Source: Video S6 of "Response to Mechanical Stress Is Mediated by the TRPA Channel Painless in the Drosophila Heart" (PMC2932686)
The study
The authors film the beating cardiac tube of third-instar Drosophila larvae through the transparent cuticle, and test how heart activity relates to mechanical forces and to the gene painless (pain), which encodes a TRPA-family cation channel.

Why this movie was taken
It belongs to a set comparing wild-type, pain knockdown, pain mutant and pain re-expression larvae. This larva carries the pain3 mutation, with pain re-expressed in the heart by the heart-specific driver NP1029-Gal4. The caption says a pain cDNA was used; the main text says pain3 is an EP insertion from which Gal4 drives the endogenous gene. The same driver expresses membrane-bound GFP, so the bright signal in this single greyscale panel marks the cardiac tube. The larva is held on adhesive tape, apparently not anaesthetised, so its body can contract as it attempts to crawl. Posterior is right. Frame interval and scale are not given.

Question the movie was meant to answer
How does the heart behave over time, including during body movements, in a pain mutant larva with pain expressed in the heart?

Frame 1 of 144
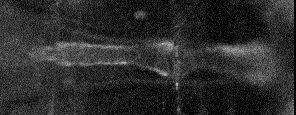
The larval heart is a muscular tube of paired cardiomyocytes under the dorsal cuticle, held by alary muscles and pumping hemolymph forward from the wide posterior heart into the narrower aorta. In other work on larvae the beat is myogenic: it starts in the heart muscle itself, usually near the posterior end, and each contraction squeezes the lumen before the wall relaxes and hemolymph re-enters through valved openings, the ostia. A single pair of valve cells at the heart-aorta junction seals the lumen in diastole and opens in systole (PMC11925464). Crawling contractions of the body wall also pull on and compress this tube, so the heart meets mechanical load from outside its own cycle. Painless is a cation channel that could help cardiomyocytes convert such load into a change in electrical activity. Here the larva is pain3 mutant with pain restored by a heart driver, which tests whether the channel acting in the heart is enough to shape that response.

At this moment the tube is probably late in systole or just relaxing. In front of a transverse line, probably a cuticle fold at a segment boundary, membrane GFP outlines two bright walls that lie close together, with faint lines left outside them. Behind the fold the posterior part, called the chamber here, is broader and already shows a lumen, though it is blurred and probably lies deeper than the focal plane. That mismatch would suit a heart relaxing from the back, but one frame cannot establish the phase of the beat.

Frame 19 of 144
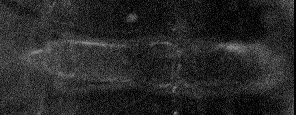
The heart is beating steadily: its cardiomyocytes repeatedly shorten to squeeze the lumen, then relax and let it refill. The anterior tube widens to about twice its narrow state, then squeezes fully three times, about five frames apart, and ends filled. Each squeeze leaves it at less than half its filled width.

The posterior chamber leads. Its end draws into a compact, bright mass about one frame before the anterior tube reaches its narrowest, and it reopens while that tube is still narrow. The same order in every beat supports a contraction that starts posteriorly and travels forward, as known in larvae.

At the front end the walls close to a GFP-bright point each time the tube starts to refill, and part again as the next squeeze begins. That timing is what the intracardiac valve at the heart-aorta junction would show, sealing in diastole and opening in systole (PMC11925464), so the wide tube on both sides of the fold is probably all heart proper.

Meanwhile the body wall anterior to the fold slides slowly forward, probably a mild crawling stretch. The heart keeps its interval through it, so no arrest is evident; this alone does not show that painless is responsible.

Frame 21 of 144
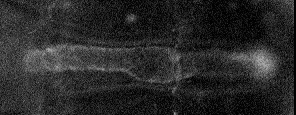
The heart goes from filled to contracted in two frames, and the cardiomyocytes themselves drive the change: the cuticle fold and the small labelled body beside the heart barely move, so body-wall compression is an unlikely cause. The posterior end does most of its closing in the first step, drawing into a compact mass where membrane GFP concentrates. The anterior stretch narrows over both steps to a little over half its width, and its walls sharpen. This slight posterior lead modestly supports a forward-travelling contraction, although the steps are too coarse to trace a wavefront.

The segment just in front of the fold narrows least, and one wall bows outward between two tighter stretches. It may be contracting later, holding displaced hemolymph, or tethered by alary muscle; these frames cannot separate those. Faint lines stay outside as the walls pull inward, probably pericardial tissue or supporting attachments. This is an ordinary systole with no clear mechanical challenge, so it does not test painless.

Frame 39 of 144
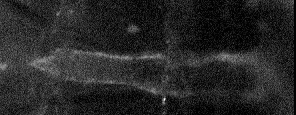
The heart keeps its rhythm: its cardiomyocytes finish the last systole and complete three more, about five frames apart, and by now the lumen is open again along most of the tube. In each of these beats the posterior end closes first, drawing into a compact mass while the anterior tube is still part-way through narrowing; about one frame later that tube reaches its narrowest, half its filled width or less, as the chamber reopens. This repeated lead makes a contraction that starts posteriorly and travels forward the best reading.

The bowed wall just in front of the fold recurs in each systole. A fixed feature, such as an alary attachment or a late-contracting segment, now seems likelier than a chance pocket of hemolymph.

In the last few frames the body wall starts to load the heart: the fold in front of the anterior tube, which had been drifting forward, turns and moves backward, while the rear fold slides slightly toward the labelled body. The segment between them begins to shorten, probably as a body-wall contraction starts. The last beat interval, about five and a half frames, is barely longer than those before it, so this mild load does not stop the heart, but that alone cannot be credited to painless.

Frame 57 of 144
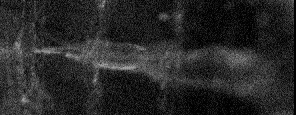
The body wall now loads the heart in earnest, and the heart stops beating under it. The segment over the anterior tube shortens by roughly a third as its front fold moves toward the rear fold, and a more anterior fold enters behind it. The posterior chamber hardly shifts, so this is axial compression rather than whole-body sliding, probably a body-wall contraction.

The heart beats twice more as the load builds. The chamber gathers into a compact mass and the anterior tube follows one to two frames later, but these beats come about six frames apart instead of five, and the anterior tube squeezes less deeply than before. After the second beat, about eight frames before the end of this stretch, no systole follows. The chamber reopens and stays open, while the anterior tube stays at about two thirds of its filled width instead of refilling. The chamber has therefore paused in diastole, with the front held part-narrow, probably by the shortening segment. At the front end the walls stay closed in a thin strand, perhaps the sealed valve and the collapsed aorta ahead of it.

Slowing before stopping suggests that the load acts on pacemaking as well as shape. A load-sensitive channel such as painless might do this, but this larva alone cannot show it.

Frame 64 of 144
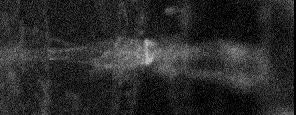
The body-wall contraction now folds the heart tube, while the posterior chamber stays relaxed. The front fold of the shortening segment keeps moving backward, and the chamber shifts much less. Between the folds, the long cardiac wall blurs and curves inward. A sharp transverse band of membrane GFP then crosses the tube near the segment's rear and strengthens. It is probably heart wall buckled and seen edge-on, though a shift in focus or an internal valve-like structure could contribute. Further forward, the thin strand resolves into separate walls, so its earlier closed look probably came partly from tilt or focus.

The chamber's lumen stays open in every frame, with almost no change in width. About fifteen frames have now passed since the last systole, roughly three of the earlier five-frame cycles, so the heart has skipped at least two beats in diastole under load. Heart-expressed painless might promote this pause by changing cardiomyocyte excitability, but passive restraint remains possible; resumed beating on release would help define the pause.

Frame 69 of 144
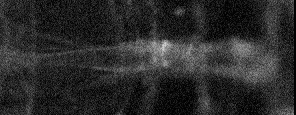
The load on the heart is moving toward the posterior: the anterior body wall is lengthening again while the region in front of the chamber is squeezed. The front fold slips forward as the folds behind it move back, and the anterior tube is drawn out between them. In other larvae, contraction waves run from tail to head in forward crawling and from head to tail in backward crawling (PMC4637366), so this rearward passage probably belongs to a backing or withdrawing movement.

The anterior tube's blurred walls straighten and sharpen into a tapering tube around a clear lumen. The transverse GFP band moves back toward the chamber, broadens and fades, which supports a temporary buckle, now partly unfolding, over a valve-like structure, though refocusing could also contribute.

The chamber is pushed backward too, by less than the band. Its lumen looks shorter and perhaps slightly narrower, but it stays open throughout and never gathers into a compact mass. This small change tracks the compression, so it is probably passive and not a systole.

The diastolic pause therefore persists, now about twenty frames long, while the anterior load eases. If load is holding the beat, the posterior compression may matter most, but whether painless senses it remains a guess.

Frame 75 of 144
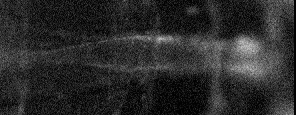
The body-wall load keeps moving rearward, and the heart in front of it unfolds and distends without beating. The front fold slips forward while the rear fold moves toward the chamber, lengthening the segments over the anterior tube. The transverse GFP band fades within a few frames, leaving a bright patch along one wall and an open lumen. This strongly favours the buckle over a valve-like structure. The tube then widens by roughly a third, mostly as that wall bows outward, probably from elastic recoil and perhaps hemolymph displaced from behind.

The chamber, now shorter under compression, draws its two bright lobes together and brightens, more clearly in the last few frames. This is slower than the earlier two-frame systole and follows the advancing fold, so passive compression seems likelier, but the start of a weak or slow contraction is possible.

No systole reaches the anterior tube, so the pause probably continues there; anterior unloading alone has not ended it. Painless's part remains unproven.

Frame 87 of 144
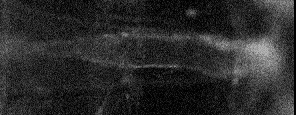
The heart breaks its pause: after about 35 frames without a squeeze of the anterior tube, the time of roughly seven of its earlier beats, its cardiomyocytes contract again. The tube first swells a little further, while the chamber stays short under the rearward-moving fold and its two lobes brighten and merge. The chamber's GFP peaks about two frames before the tube starts to narrow, then drops. That could be a posterior lead, but the chamber is too blurred and compressed to separate contraction from squeezing.

Within two frames the tube then squeezes to about half its width, and it largely reopens over the next two. A faint outer line stays behind as the wall pulls inward, and the rear fold creeps at its earlier pace, so this is an active beat and not passive compression.

The beat returns while that fold is still moving toward the chamber, so posterior compression alone does not hold the pause. The labelled body and the tissue farther forward are already moving forward again, so delayed recovery after anterior unloading, or stretch of the refilled tube, probably fits better. A pause that ends within this movement is consistent with a reversible, load-linked change in excitability, but only comparison with pain mutants can implicate painless.

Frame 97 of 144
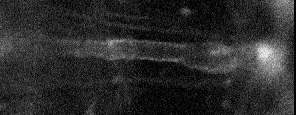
The heart is back in repeated beating as the body-wall load eases. After the first beat following the pause, its cardiomyocytes complete two more systoles: the anterior tube squeezes to about half its width, reopens fully to slightly wider than before, then squeezes again. The first narrow state comes about six frames after that of the restart beat and the next about five and a half frames later, so the rhythm returns slightly slow and quickens. The pause lasted about six times longer, so an unusually long but ordinary diastole is a weak explanation for it.

The fold has reversed and creeps forward, and tissue farther forward moves more, so the body wall is probably lengthening and releasing the chamber. This movement is too slow and steady to cause the squeezes. In the first, tissue near the fold draws inward while the anterior tube is still fairly wide, again fitting a posterior lead.

The bowed wall returns in both systoles, so it has survived the buckling as a fixed feature. Full refilling and strong contraction suggest that the load left no lasting impairment, and the quickening suggests a pacemaker recovering over a few beats. Heart-expressed painless may aid this reversible response, but this larva alone cannot show it.

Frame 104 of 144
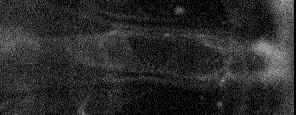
The heart settles into an even rhythm: its cardiomyocytes relax, refill the tube, contract and refill again, with the two narrowest states about five frames apart, close to the interval before the load built up. The anterior tube roughly doubles in width within two frames of systole, squeezes back over about three, then reopens to its full width just as quickly. Relaxation therefore restores the lumen promptly, probably through wall recoil and the pull of suspensory attachments.

The chamber also recovers from its shortened state. The fold creeps forward while the chamber's rear stays nearly in place, so this region lengthens, and the membrane GFP, compact at first, spreads into walls around a visible lumen. In the second refill the chamber is already open while the anterior tube is still narrow, consistent with relaxation following a posterior-first contraction.

The interval has shortened at each beat since the restart, from about six frames to five, so pacemaking as well as contractility is recovering. That fits a load-linked, reversible pause, but painless's role still needs the mutant comparison.

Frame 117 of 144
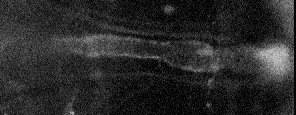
The heart holds its recovered rhythm while the body wall keeps lengthening. Its chamber gathers, reopens, gathers, reopens and gathers again, at matching phases about five frames apart, so the earlier even spacing now extends over several beats. In the last systole the anterior tube goes from wide open to about half its width in two frames. Twice the chamber has already reopened while the anterior tube is still narrow, again fitting posterior-led contraction and relaxation.

The fold and the tissue ahead of it slide steadily forward together, while the chamber's relaxed position barely changes. The chamber region is therefore being stretched, without slowing the beat, so this milder load does not reproduce the pause.

The bowed segment stays fuller than the tube ahead of it, and a bright GFP patch appears beside the fold whenever the chamber closes, then fades. This may be thickening wall muscle, an ostial lip or a valve cell. Sustained rhythm supports full recovery but cannot assign it to painless.

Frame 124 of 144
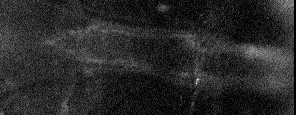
The heart holds its rhythm, and this beat shows clearly that systole runs from posterior to anterior. The chamber is already a compact mass while the anterior tube is still narrowing. One frame later, the chamber walls begin to separate as that tube reaches its narrowest, less than half its filled width. Both regions then reopen within two frames. The narrow and filled states again recur about five frames apart.

Body-wall motion continues: the fold moves forward two to three times farther than the tissue ahead, slightly shortening that region and lengthening the one over the chamber. It slows toward the end. The beat continues unchanged through this gentle load.

The GFP patch by the fold is sharpest as the chamber starts reopening, when it curves across the rear of the bowed segment; as the tube refills, both walls turn inward there as a pair of short lips. Paired lips in early filling would suit an ostium, where hemolymph enters, though folded muscle remains possible. A backflow valve is less likely at this site, because the larval heart has a single pair of valve cells at its junction with the aorta (PMC11925464). A better valve candidate lies at the front end, where the walls meet at a GFP-bright point as the tube refills. Painless's contribution is still untested here.

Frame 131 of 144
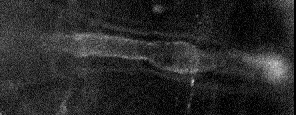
The heart keeps its recovered rhythm, completing one beat and carrying the next into mid-systole. The compact chamber returns five frames after its previous closure, with the anterior tube about as narrow as before, so both timing and contraction depth are steady.

Each contraction starts gently: in the first frame the chamber walls draw together while the anterior tube is only slightly narrowed, and most of the squeeze follows in the next. The tube reaches its narrowest, less than half its filled width, as the chamber begins to reopen, again supporting posterior-led conduction. The bowed segment narrows and refills with its neighbours, only less fully, so local tethering now seems likelier than late contraction.

The GFP curve across that segment's rear is already present when the chamber is most compact, while the front end of the tube is open. The front end closes to a point only once the tube refills, so it behaves as the intracardiac valve should and the curve by the fold does not.

The fold and labelled body creep forward together, mildly stretching the chamber region without slowing the beat. No strong load recurs, so painless is not tested further.

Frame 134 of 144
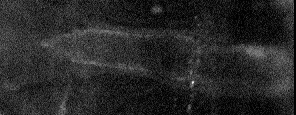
The heart finishes systole and refills, and the chamber relaxes first. Its compact mass is already separating into two walls as the anterior tube reaches its narrowest, so hemolymph can probably begin re-entering posteriorly while cardiomyocytes farther forward are still squeezing. The anterior tube then does most of its reopening in a single frame and widens a little more in the next, ending at nearly twice its narrowest width.

The fold and labelled body hardly move, so body-wall motion cannot explain this filling. Release of cardiomyocyte tension, with wall recoil and the pull of attachments, fits better. The faint lines left outside during systole disappear as the walls swing out to meet them, suggesting a supporting or pericardial layer lying close to the filled heart.

The bowed segment blends into the widened tube, consistent with local tethering that shows mainly during contraction. A GFP-marked wall still curves inward beside the fold in diastole, so it is probably a lasting constriction or lip, not just muscle folded by systole. Without a new load, painless is not tested.

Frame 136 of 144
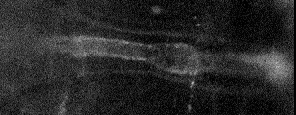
The heart fires its next systole on schedule, and the chamber leads clearly. In the first frame the chamber goes from two separated walls to a compact GFP-bright mass, while the anterior tube has lost only about a quarter of its width; a frame later that tube is down to about half and the chamber has barely changed. The compact chamber recurs about five frames after its last closure, so the rhythm holds. The gentle start of each contraction therefore belongs to the anterior tube, since the chamber can close mostly within one frame.

The front end of the tube, closed to a point while the heart was filled, opens as the squeeze begins, as expected if a valve there lets hemolymph into the aorta.

Faint lines stay where the filled walls lay, strengthening the case for a closely apposed outer layer. Near the front of the tube, a very faint strand seems to cross the new gap between wall and layer in one frame. It could be a suspensory attachment stretched by contraction, but it is close to the noise.

The bowed segment narrows too, but stays fuller than the tube ahead. The fold hardly moves, so the cardiomyocytes drive this squeeze, and painless is not newly tested.

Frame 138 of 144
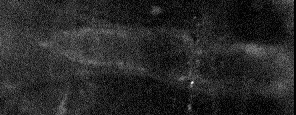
The heart relaxes out of this systole and refills, again with the chamber ahead of the anterior tube. The chamber's compact mass separates into two walls around an open lumen within one frame, then barely changes. The anterior tube recovers only about half its lost width in that step and the rest in the next, ending nearly twice its narrowest width. Cardiomyocytes that contracted first therefore seem to release first, probably letting hemolymph enter posteriorly before the front has finished relaxing.

At the front, the walls converge on a GFP-marked point in the first frame of filling, when the tube is still half narrowed, and stay together as it fills. This is probably the intracardiac valve closing at the junction with the aorta; its cells round up and seal the lumen in diastole (PMC11925464), which would keep refilling from drawing hemolymph back out of the aorta. A tilt of the front out of focus is a weaker alternative.

The gap between heart wall and outer layer narrows, then closes, leaving a faint spot on the outer layer near the front. The inward curve beside the fold persists, supporting a lasting constriction or ostial lip. The fold stays still, so this refilling is the heart's own, and painless is not newly tested.

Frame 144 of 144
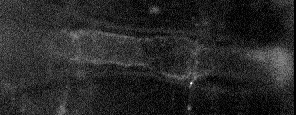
The heart completes one more beat and starts another, ending the movie in its recovered rhythm. The chamber closes over two frames while the anterior tube narrows more gradually, reaching about half its filled width a frame later as the chamber's membrane GFP starts to spread again. Both then refill, chamber first. The final frame nearly repeats the early-systole state of five frames before, and the fold stays still, so the cardiomyocytes set this timing.

The point where the front walls converge opens as systole begins and closes again as the tube relaxes. A fixed taper cannot do this; it matches the intracardiac valve, which opens under systolic pressure and seals in diastole, although no valve-cell marker confirms it.

Overall, this larva's heart slows and then pauses with its chamber relaxed during a strong body-wall contraction, restarts before that movement ends, regains its interval within a few beats and beats steadily through milder stretch. Painless acting in cardiomyocytes could support that response, but passive restraint may contribute, and one larva must be read against pain mutants lacking heart expression.

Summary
The larval heart is a tube of contractile cardiomyocytes that empties by active squeezing and refills as its wall recoils, helped by attachments to surrounding tissue. Membrane GFP shows a regular beat from the start, about every five frames, with the posterior chamber closing about one frame before the anterior tube. From about frame 35 a body-wall contraction shortens the segment over the anterior tube. The interval lengthens to about six frames, the squeezes become shallower, and after a last systole near frame 48 the beat stops. The chamber stays open while the anterior tube is held part-narrow and then buckles, near frames 60-70. The load travels from anterior to posterior, as in backward rather than forward crawling (PMC4637366). The tube unfolds and distends by frame 80, and beating returns near frame 84, while the rear fold is still advancing on the chamber. The first interval is about six frames, then five, and slightly under five by the end. Milder stretch in frames 97–131 does not interrupt the rhythm.

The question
The movie answers this well for one larva. The heart beats regularly, pauses for about 36 frames (roughly seven beats) during the strong body-wall contraction, restarts before the movement ends and recovers its rhythm within a few beats. Companion movies give the comparison: the wild-type heart also stops during a general contraction, for about nine of its cycles, whereas hearts of a pain4 mutant and a heart pain-knockdown larva keep beating while they are shortened and folded. Folding alone therefore need not stop a heart, and the pause here resembles wild type, which supports painless acting in the heart. Limits are one load in one larva, a mutant control shown for pain4 and not pain3, and loads that were not matched between animals.

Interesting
1. The beat slows before it stops and restarts slow before speeding up, while the chamber is still being compressed. This suggests that load acts on the pacemaker, and that anterior unloading or stretch of the refilled wall may permit restart; it is a tentative reading from one event. Controlled local compression or stretch, with cardiac calcium imaging, would test which region matters.

2. The front end of the wide tube closes to a GFP-bright point whenever the heart refills and opens as systole begins, in beats before and after the pause. This is the behaviour of the intracardiac valve (PMC11925464), and I am fairly confident of the timing though not of the cell identity. Separately, both walls turn inward beside the fold as the tube refills, behind a segment that stays bowed in systole; an ostium is likeliest. Confocal imaging with valve-cell and ostial markers would settle both.

3. Faint lines stay outside as the wall pulls inward and merge with it on refilling. A closely apposed pericardial or supporting layer is fairly clear; whether attachments to it store elastic energy for refilling is speculative. Cutting labelled attachments should slow or reduce reopening if they do.

